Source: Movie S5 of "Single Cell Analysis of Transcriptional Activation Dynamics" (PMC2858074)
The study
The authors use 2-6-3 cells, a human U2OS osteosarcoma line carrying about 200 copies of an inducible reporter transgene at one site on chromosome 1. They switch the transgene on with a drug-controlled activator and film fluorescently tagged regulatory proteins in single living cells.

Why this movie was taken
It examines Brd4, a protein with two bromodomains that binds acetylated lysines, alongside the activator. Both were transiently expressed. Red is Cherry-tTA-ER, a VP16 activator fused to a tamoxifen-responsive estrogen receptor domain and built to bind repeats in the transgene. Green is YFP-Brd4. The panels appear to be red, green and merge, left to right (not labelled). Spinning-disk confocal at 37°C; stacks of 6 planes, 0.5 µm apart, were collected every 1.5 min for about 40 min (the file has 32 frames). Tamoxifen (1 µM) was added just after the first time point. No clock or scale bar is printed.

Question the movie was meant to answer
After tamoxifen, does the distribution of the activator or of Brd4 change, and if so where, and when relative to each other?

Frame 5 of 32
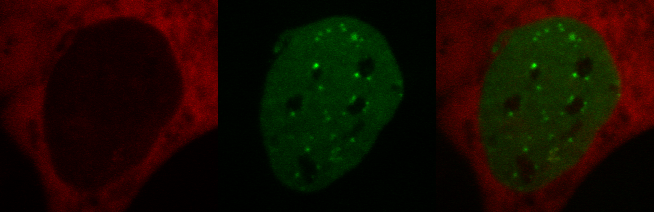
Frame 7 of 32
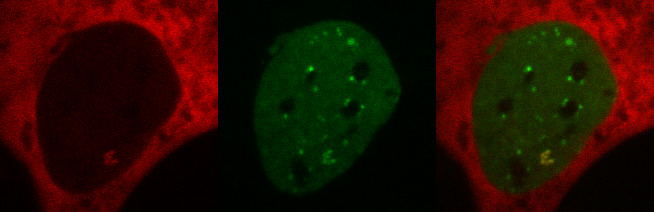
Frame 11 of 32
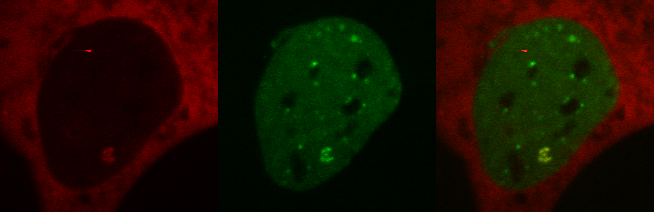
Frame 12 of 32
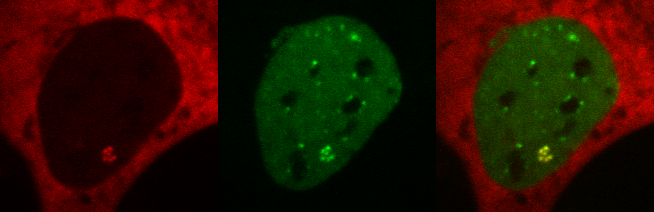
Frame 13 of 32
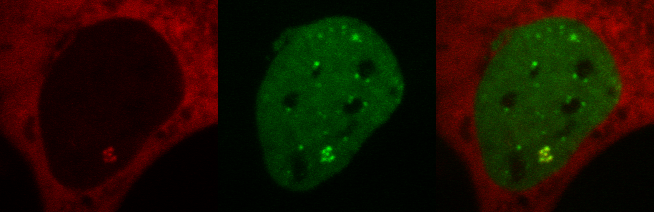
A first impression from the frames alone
Brd4 enrichment fills and saturates ahead of its own recruiter. Seen: both proteins are first discernible together at frame 4, but Brd4 is well outlined while the activator is barely above background in frames 4 to 6. In the merge the array then shifts from Brd4-dominated toward activator-dominated. The notes' normalised estimates put Brd4 half-loading at about 11 min and its plateau near 30 min, against 14 to 15 min and 37 min for the activator. Inference: Brd4 loading per activator is highest early, so a few activators may acetylate many nucleosomes or otherwise nucleate Brd4, after which sites or available Brd4 run out. Different detection sensitivity and normalisation (cytoplasm versus nucleoplasm) could distort the comparison.

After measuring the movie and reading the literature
Brd4 fills the gene array before the activator
When a gene array is switched on, the reader protein Brd4 appears together with the activator but levels off some minutes earlier in the one cell filmed, as the authors' own six-cell graph also shows although their text mentions only the shared start.

The tests that would settle the cause cannot be run on this movie: acetyltransferase inhibition, bromodomain-dead Brd4, a fluorophore swap, and an acetylation time course. What follows concerns kinetics in one Brd4 cell and one six-cell mean.

Tamoxifen sends a VP16 activator to an array of about 200 transgene copies, and Brd4, a reader of acetylated lysine, joins it. The first reader proposed that Brd4 fills the array ahead of its own recruiter and then saturates. "Ahead" holds for the middle and end of loading, not the start: both proteins first show the array's shape at frame 4. The activator looks faint there mainly because its display is dim. The merge cannot be trusted for balance, since green appears rescaled in every frame and red gain jumps.

After scaling to cytoplasm and nucleoplasm, Brd4 reaches 50% and 90% at 11.2 and 26.9 min, the activator at 13.8 and 35.5 min. Late on, Brd4 is flat while the activator climbs from 0.83 to 1.00 of its final level. Brd4 lies above the diagonal in 18-20 of 20 rising points under four normalisations. Whether the half-time lag is significant in this cell depends on the bootstrap: one includes zero, one gives 1.4-5.0 min.

The paper supplies the replication. Figure 7B, six cells, shows equal 5% times and a Brd4 curve that is steeper and flat about ten minutes earlier. The text reports only that Brd4 accumulates with the activator. The result is printed but unremarked.

The comparison movies are weaker than I first wrote. Brd2 and MS2 lag under every normalisation, 2 of 4. GCN5 and Pol II change order with the denominator, because red cytoplasm fades to about a half and a quarter. The claim that GCN5 tracks the activator therefore rests on Figure 4B, not on Movie S2.

What limits Brd4 is inference. Bulk depletion is very unlikely, as the array holds about 3% of in-plane nuclear signal. Limiting acetylated or otherwise competent sites fits best; amplification and self-nucleation remain open. Brd2's lag argues against acetylation simply outrunning the activator for every reader. Among papers opened, PMC8133748 gives BET proteins distinct recruitment kinetics, and PMC11238092 has acetylated chromatin seeding Brd4 clusters; neither relates Brd4 to activator loading. What is left as new is a stated Brd4-activator curve, a modest addition to a published graph.

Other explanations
1. Per-frame rescaling, array-linked ceiling. Real and shortens raw Brd4 90% time to 20.2 from 26.9 min, but the lead survives normalisation and is in Fig 7B. As sole cause about 0.1.
2. Colour-specific detection, unknown gamma, or an activator plateau not yet reached. Linear sensitivity alone cannot bend a curve; the others could. No fluorophore swap. About 0.15.
3. Focus or stage shift between frames 6 and 7 (array moves about 4 px each way, left-rim cytoplasm jumps). May distort the early ratios, especially frame 4; Brd4 still leads in frames 8-10. About 0.1.
4. Available Brd4 runs out. Array excess is about 3% of in-plane nuclear Brd4, so bulk depletion is under 0.05; a small free active fraction or endogenous Brd4 competition is not excluded.
5. Catalytic amplification or Brd4 self-nucleation. Untested; about 0.3 that one contributes. Against acetylation generally outrunning activator: Brd2, which needs its bromodomains, lags in S6 under all normalisations (half 17.5-22.1 against 13.6-14.3 min) and at onset in Fig 8B (7.0 against 4.9 min). For: the averaged Brd2 curve in Fig 8B also flattens early.
6. YFP bleaching. Same-frame nucleoplasm division corrects it; about 0.05.

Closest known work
PMC2858074 (source, opened): Fig 7B already shows the divergence in 6 cells; what is left is only saying it and plotting Brd4 against activator. PMC8133748 (opened at passages): ChIP-seq in stimulated neurons, BET proteins recruited with different kinetics, BRD4 delayed and partly bromodomain-independent; no single cells, no activator loading, and BRD2 before BRD4, the opposite order to here. PMC11238092 (opened at passages): acetylated chromatin seeds BRD4 clusters; supports a nucleation reading, no activator titration. PMC9768169 (abstract only): BRD4 clusters near an active tagged gene.

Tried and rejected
Merge colour shift as evidence: rejected, gain changes between frames. Logistic t5 on this cell: unstable, about 3-4 min for both, with t90 of 40-68 min for the normalised and red curves; empirical crossings used. Green matched filter for onset: speckles exceed the early array. Movie S2 as a GCN5 control, used in my first draft: withdrawn; red cytoplasm falls 63 to 34 and the lag changes sign with normalisation. Movie S3 as a repeat: rejected; cytoplasm 86 to 23, Pol II leads or lags by choice of denominator. MS2 lagging in S4 disagrees with the near-overlay in Fig 6B, so single movies need not match the means. Brd4 pool depletion: rejected as bulk cause (about 3%). Searches for an activator-Brd4 loading curve found nothing closer; closed papers were not searched.

